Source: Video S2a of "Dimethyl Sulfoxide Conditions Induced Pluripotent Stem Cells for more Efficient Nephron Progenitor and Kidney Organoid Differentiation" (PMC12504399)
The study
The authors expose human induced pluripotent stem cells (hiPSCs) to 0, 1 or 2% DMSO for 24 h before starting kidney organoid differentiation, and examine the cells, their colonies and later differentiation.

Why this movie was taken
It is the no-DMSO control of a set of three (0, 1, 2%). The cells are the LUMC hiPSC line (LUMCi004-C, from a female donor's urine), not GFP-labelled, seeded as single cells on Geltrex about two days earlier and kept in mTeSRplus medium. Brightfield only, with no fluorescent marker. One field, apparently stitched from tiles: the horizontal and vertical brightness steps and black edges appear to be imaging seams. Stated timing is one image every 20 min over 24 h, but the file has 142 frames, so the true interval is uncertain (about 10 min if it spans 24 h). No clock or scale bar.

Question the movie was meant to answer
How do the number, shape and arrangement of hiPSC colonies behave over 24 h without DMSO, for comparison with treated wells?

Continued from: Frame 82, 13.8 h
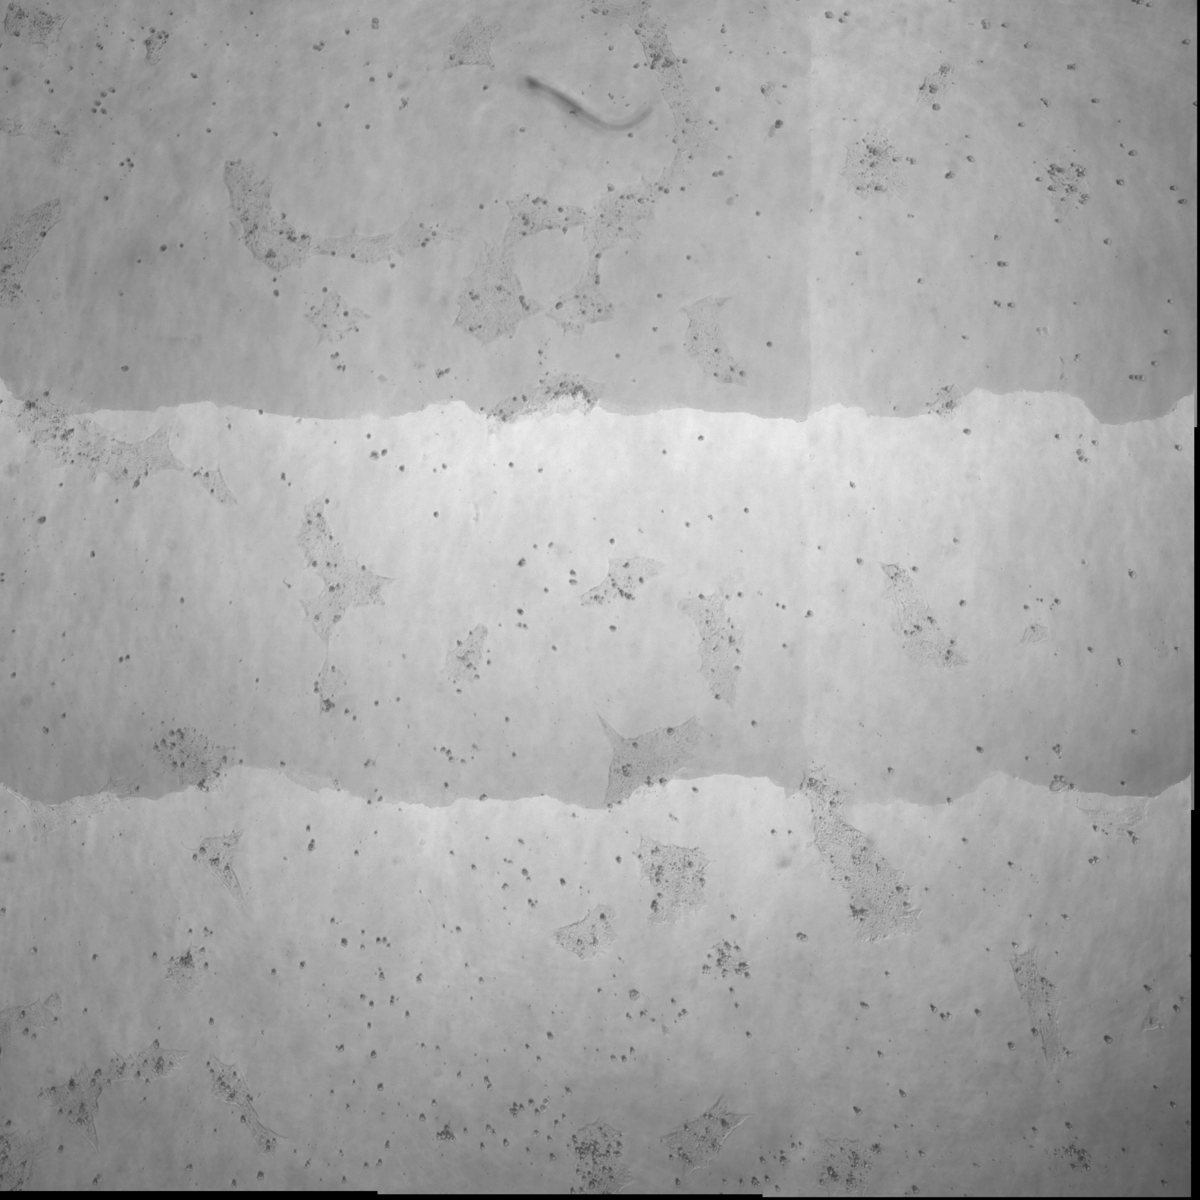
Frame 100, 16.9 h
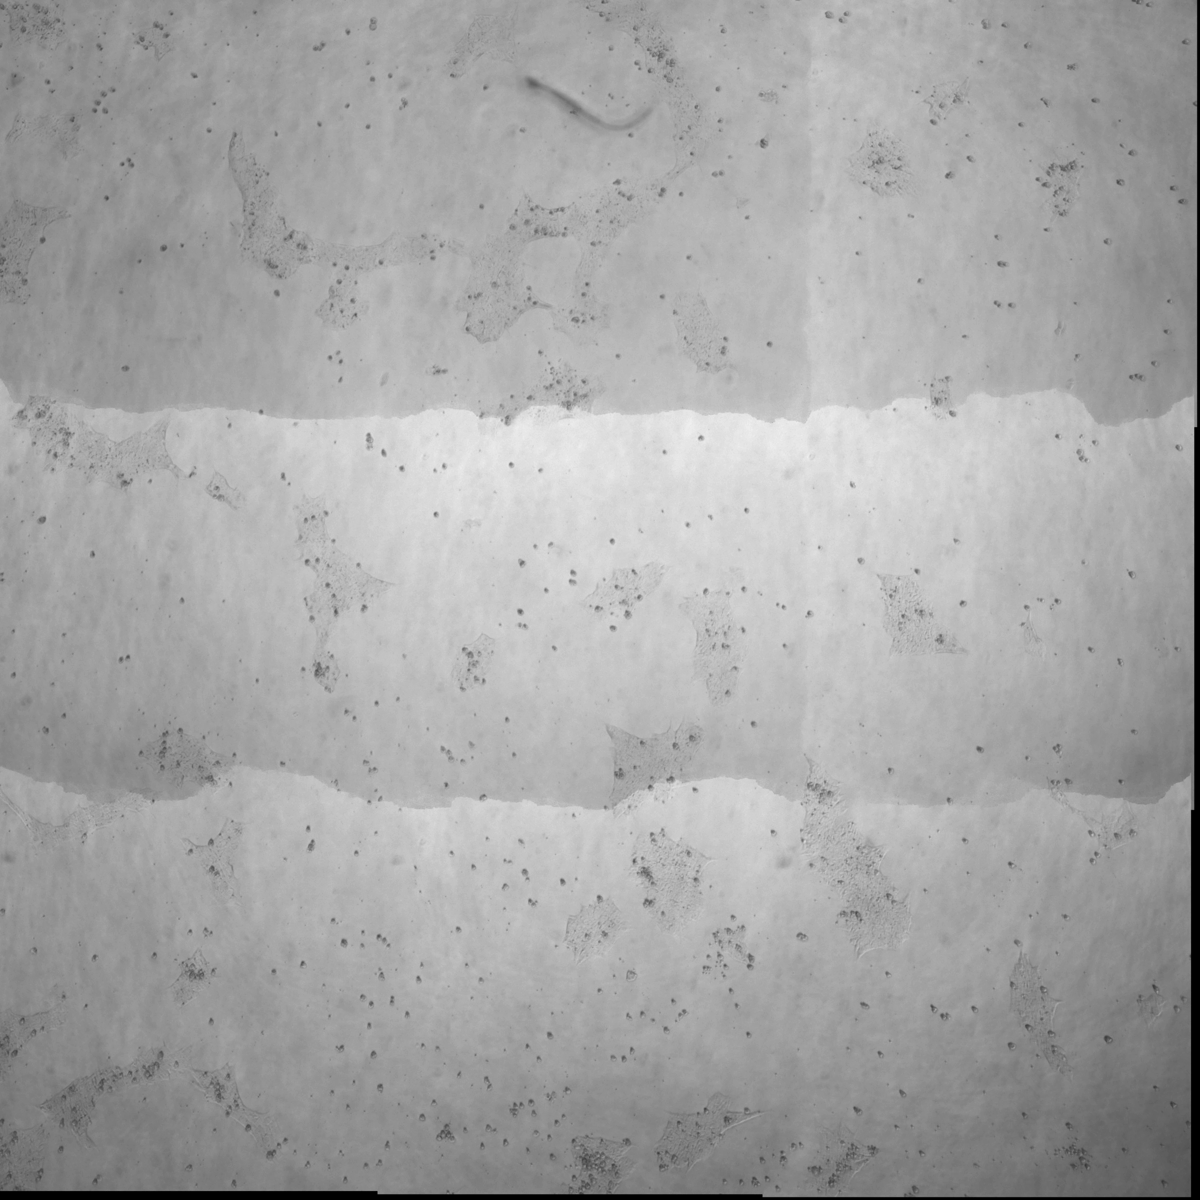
Contacts between colonies are now being reinforced in some places and lost in others, so colony number no longer moves only downward. Left of the former dumbbell, the strip's thin process has shortened and thickened, drawing the small colony below toward it. That fits contractile actin pulling through a stable cell-cell contact. In the upper well, the loop's left limb has extended a process to the right limb by about 15.8 h, nearly or fully closing the ring around its bare centre, and the curved colony to its left reaches or almost reaches the loop.

The far-left colony instead loses its hold on the small neighbour it had reached. Their joining process lengthens and thins, then parts at about 15.7 h, leaving that neighbour a separate island again. Fine strands reach back across the gap without holding by 16.9 h. Probably opposing traction outstripped a young junction, so a new contact is not yet a merger.

The smooth-edged block's spike shortens and the curved edge beside it flattens, suggesting that its corner anchor is yielding. Right of the dumbbell, the joined strip broadens into a triangular sheet, so that merger holds. Broadening alone does not show division.

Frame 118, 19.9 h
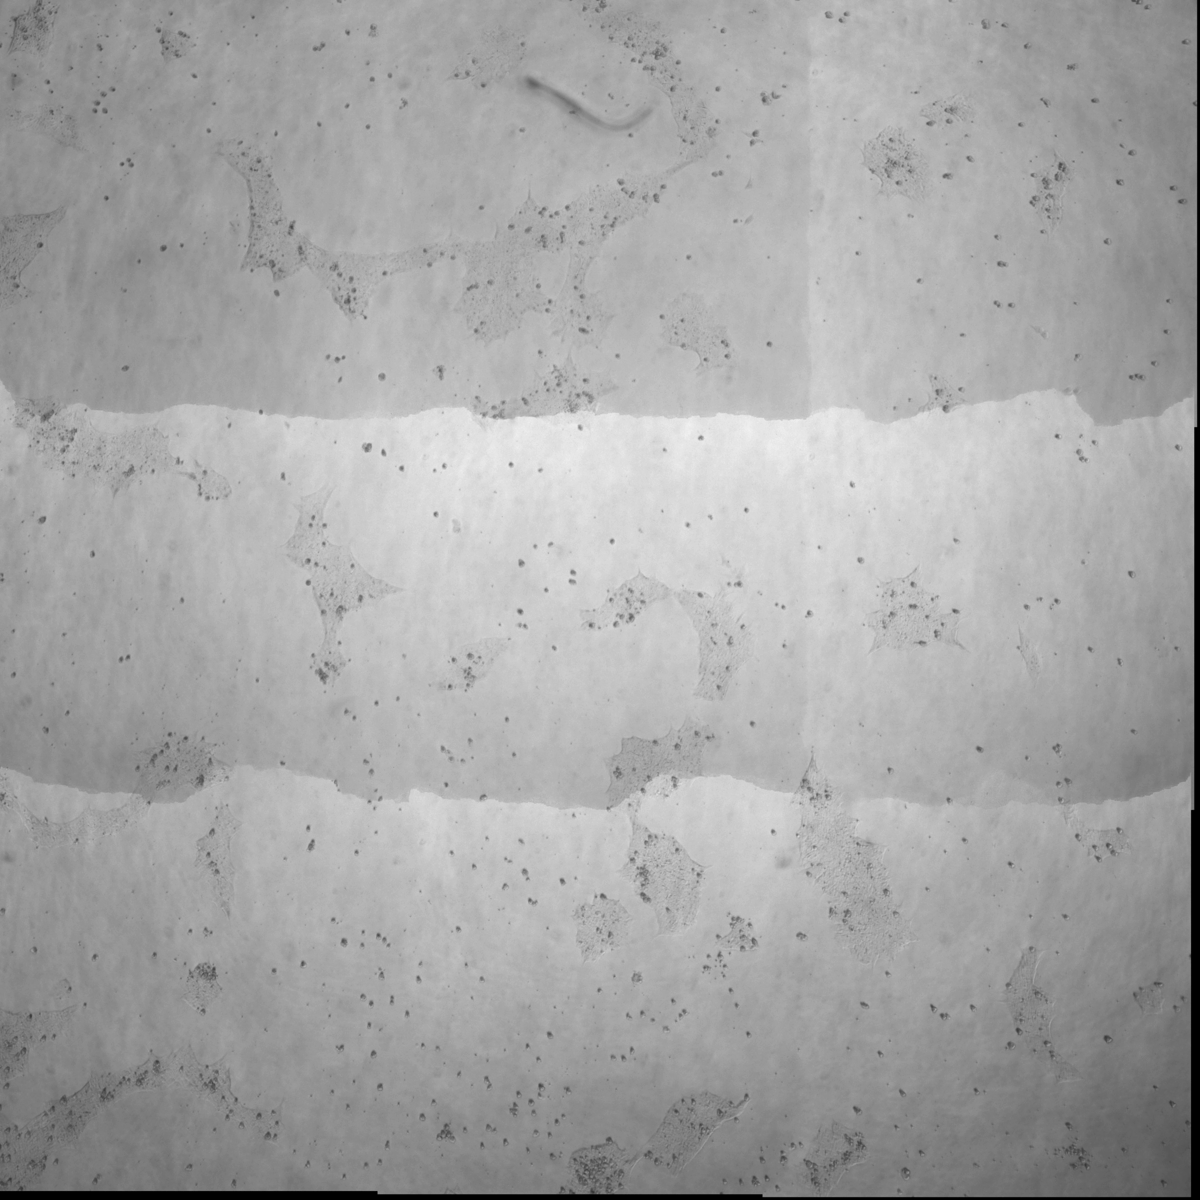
Reconnection now outweighs separation. By about 18.4 h the former dumbbell and the small colony beside it meet through extensions from both, and their contact then persists as a continuous arch around bare matrix. Its smooth inner edge suggests that a contractile actin cable spans the new junctions, though brightfield cannot show one. At far left, the small neighbour that parted is linked again from about 17.2 h, but the bridge stays thin and is frayed by 19.9 h, so this contact is still uncertain.

In the upper well, the curved colony now joins the loop and has absorbed the small colony below it. Cells spread into the loop's bare centre, narrowing it to a slit. In the lower left, the two-colony band meets a third colony at its peak and the corner colony at its base, making one inverted-V band by about 19.4 h.

The block's spike has retracted, leaving a ragged edge, which supports the earlier idea of a yielding anchor. The colony beneath it sends up a narrow process from about 17.9 h that now reaches, or nearly reaches, the block. The triangular sheet has become star-shaped, probably as edge cells pull outward at several adhesions. Division remains unresolved.

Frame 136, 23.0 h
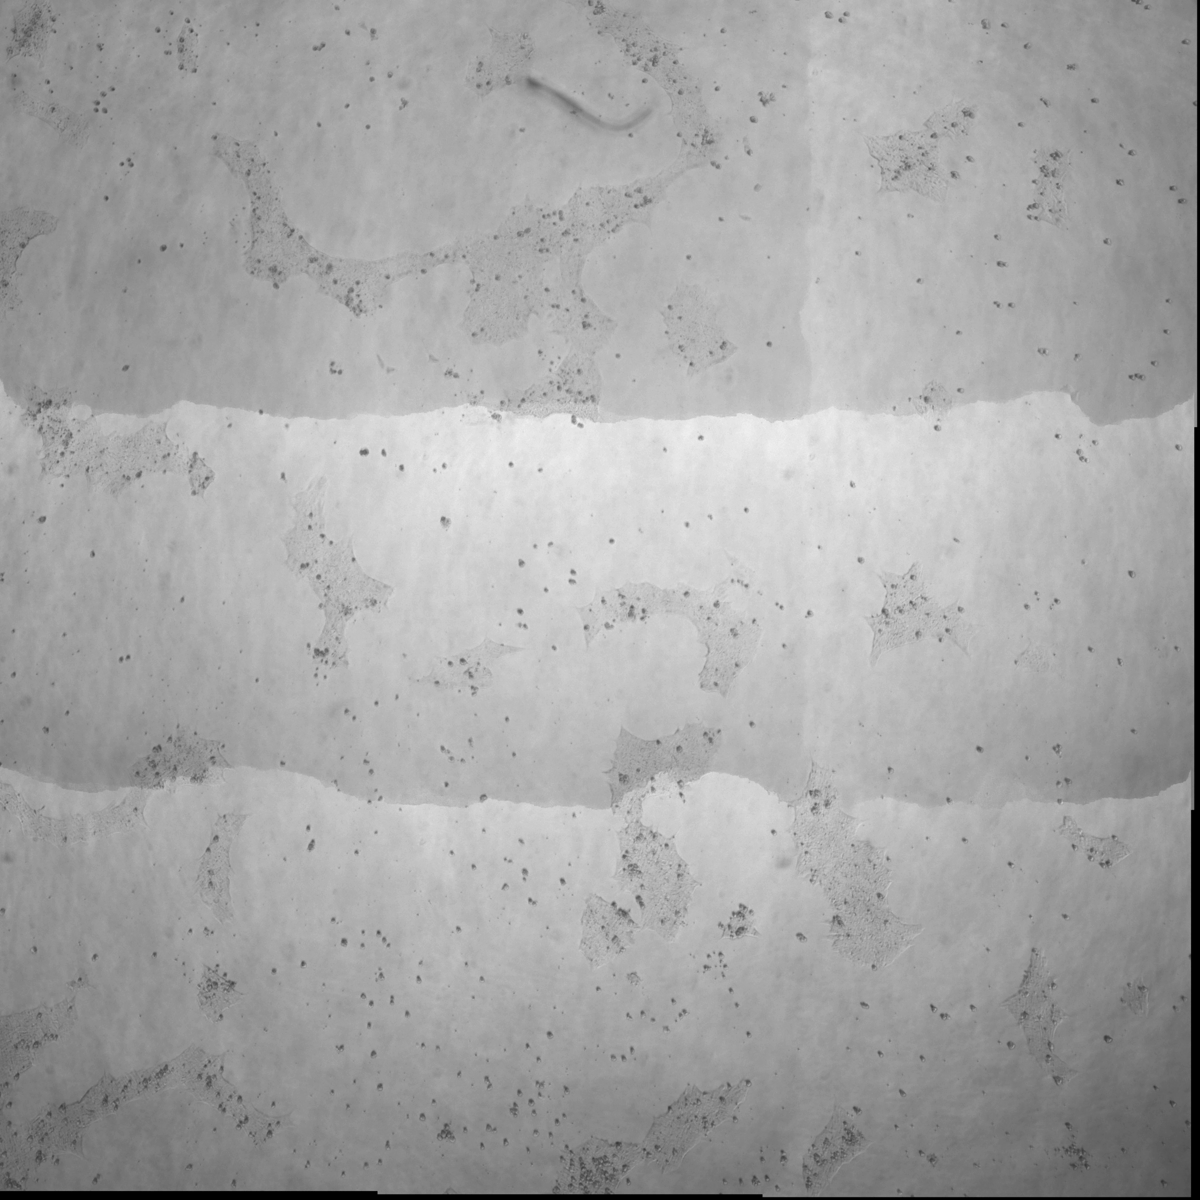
Fusion continues to dominate, and earlier contacts are being strengthened into load-bearing bridges. The narrow process from the colony beneath the block thickens from about 20.9 h into a broad neck, so that contact holds. At about 22.5 h the same colony also meets the small rounded one beside it, making a three-part chain. Cells probably move into these bridges as cadherin junctions and actin mature, much as the dumbbell's waist filled earlier. At far left the uncertain contact is also settled: the small neighbour draws close, and a broad sheet joins it to the larger colony from about 22 h.

The arch's crown widens while its inner edge stays smoothly curved, which fits a balance between rim tension and firmly anchored ends. In the upper network the thin right-hand strand becomes a thicker band, and its lower leg joins the dark colony beneath at about 22–22.6 h. At upper right the rounded colony now reaches its small neighbour.

Edges remain exploratory: the small island left of the arch extends tapered tips at both ends without making contact, while the strip's sideways spike shortens. So far this probable no-DMSO culture has shifted from scattered islands toward fewer, branched, motile colonies; any contribution from division remains unresolved.

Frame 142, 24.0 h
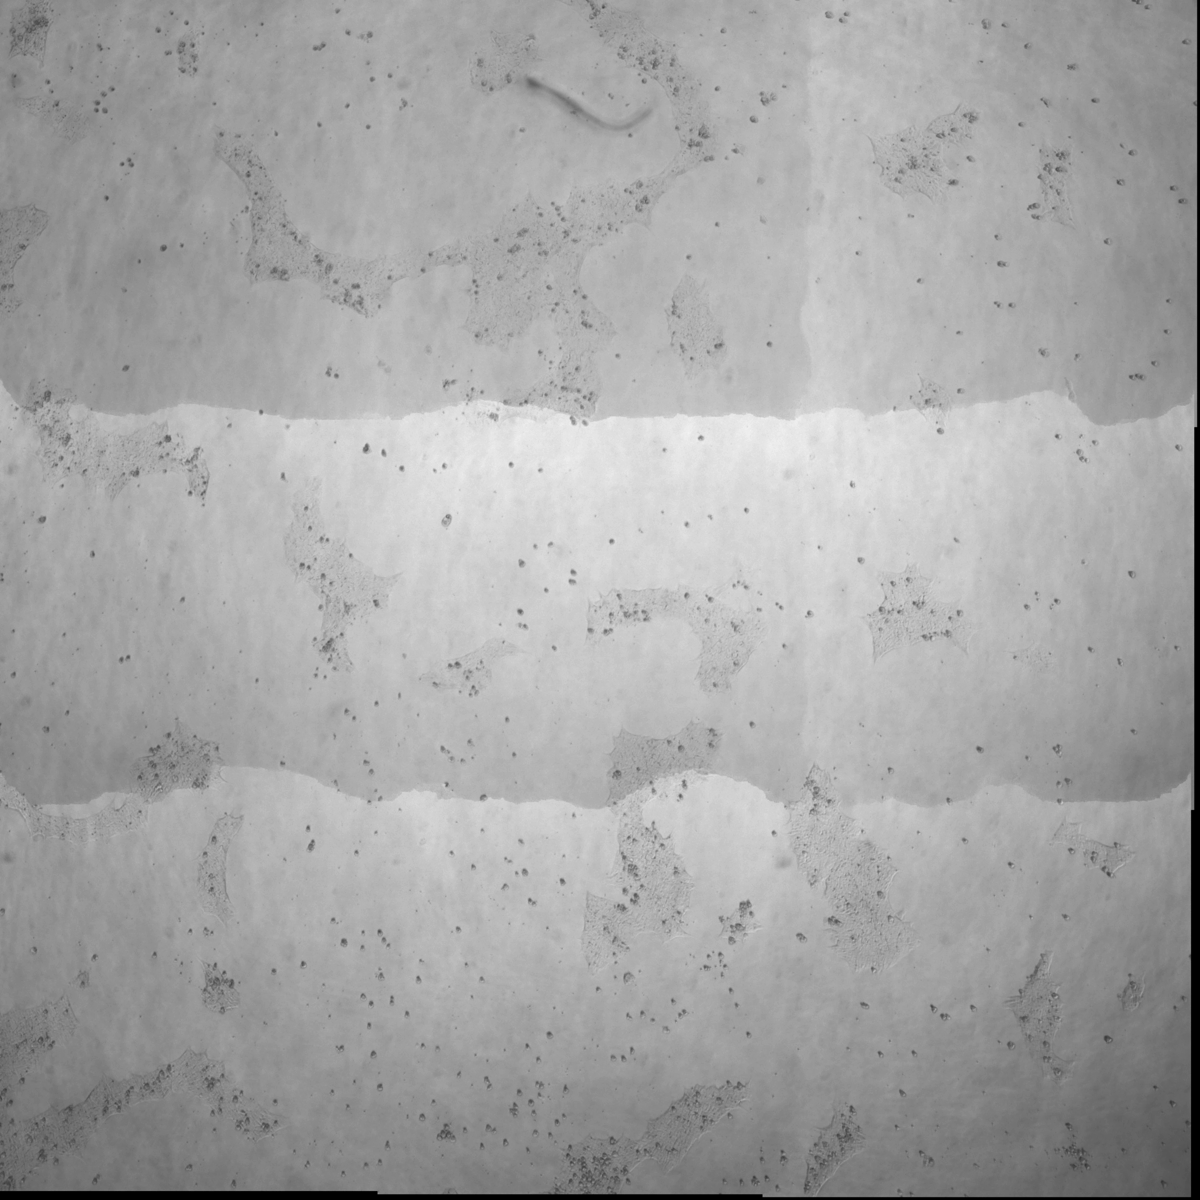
Merged colonies are consolidating their contacts while their free edges keep probing and withdrawing. Below the block, the small rounded colony flattens and its junction with the larger one broadens, supporting the three-part chain. In the upper network, the thin strand from the left limb also thickens, and the leg to the colony beneath stays joined, probably as cells spread or move into these bridges.

The star-shaped colony keeps nearly the same area and its curved edges between pointed corners. Only small gaps between arms fill while its upper point blunts, so its corner anchors turn over without a change of overall form. The island left of the arch shortens its left tip slightly without finding a partner. The strip left of it redraws its blunted sideways corner into a point while splaying at its lower end, which fits turnover of integrin adhesions.

These changes within an hour point to motility and contractility. The culture ends still sparse and dynamic, with fusion the main visible reason for fewer colonies. Colonies cover roughly twice the matrix they did at the start, but that area has hardly changed since about 14 h. Spreading alone could produce such a rise, so proliferation cannot be judged.

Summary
Human iPSCs live as cohesive colonies. In general, E-cadherin junctions and rim actomyosin hold a colony together, while integrin-anchored edge cells pull it across the Geltrex. Here, several dozen mostly compact islands tightened in the first half hour, then flattened almost in step by 1.5 h, probably as rim tension fell. By 4.6 h each reshaped independently: the dumbbell filled its waist, while other colonies stretched or gathered.

From about 4–6 h, spreading colonies met, and several contacts became continuous bands by 10.7 h. One probing process pinched off its tip, which joined another colony. An open loop formed in the upper well by about 12.8 h, nearly or fully closed by 15.8 h, and later filled into a branched sheet. At far left a small neighbour was joined by 13.8 h, parted at about 15.7 h, relinked from 17.2 h and was broadly fused from about 22 h. The former dumbbell joined its neighbour in an arch by about 18.4 h, a four-colony band formed in the lower left by about 19.4 h, and a chain formed below the block by 23 h. The culture ended at 24 h with fewer, larger, irregular colonies, still sparse and motile.

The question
The movie answers this partly. In this probable no-DMSO well, colony number falls from roughly 50 to roughly 30 by an approximate count, chiefly through fusion, although colonies near the edges may enter or leave the field. The area they cover roughly doubles by about 14 h and then stays flat. Shape shifts from mostly compact, smooth-rimmed islands (0.0 h) to thin, angular ones (4.6 h), with compaction and spreading remaining reversible. Arrangement shifts from scattered islands toward loops, arches and branched sheets (13.8, 19.9 and 24.0 h), with much bare matrix remaining. Contacts can part, but this is less conspicuous than fusion. Division cannot be judged. A single well, uncertain timing and inferred identity limit it as a baseline for the treated wells.

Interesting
1. Colonies tightened, then spread nearly together by 1.5 h. Both companion wells, probably 1 and 2% DMSO, also tightened at the start, so handling, temperature or fresh medium may trigger that step. Most of their colonies were still compact at 4.6 h and had spread by 10.7 h, so DMSO may delay spreading. I am fairly sure of the difference between wells, less of its cause, because each is one well with inferred identity. Test by varying medium change, equilibration time and DMSO while imaging a myosin reporter.

2. Fused colonies develop smooth concave edges between anchored corners, clearest in the arch at 19.9–24.0 h. Human pluripotent colonies are known to be ringed by a contractile actin fence anchored at large cornerstone adhesions (PMC6802214), which could balance adhesion here. The shape is clear; the cables are a guess in this movie. Test with phalloidin, paxillin and phospho-myosin staining, laser cuts along the edge, and myosin inhibition.

3. Dark bodies gather on spread colonies from 1.5 h and increase there as the colonies broaden, whereas their density on bare matrix stays nearly flat after 1.5 h and many isolated bodies stay put. Colonies may be shedding dying cells while they remodel; mitotic rounding or adherent debris could also contribute. I am moderately sure of the accumulation, not of its identity. Test with a live caspase-3/7 dye and a nuclear reporter, which would also reveal division.

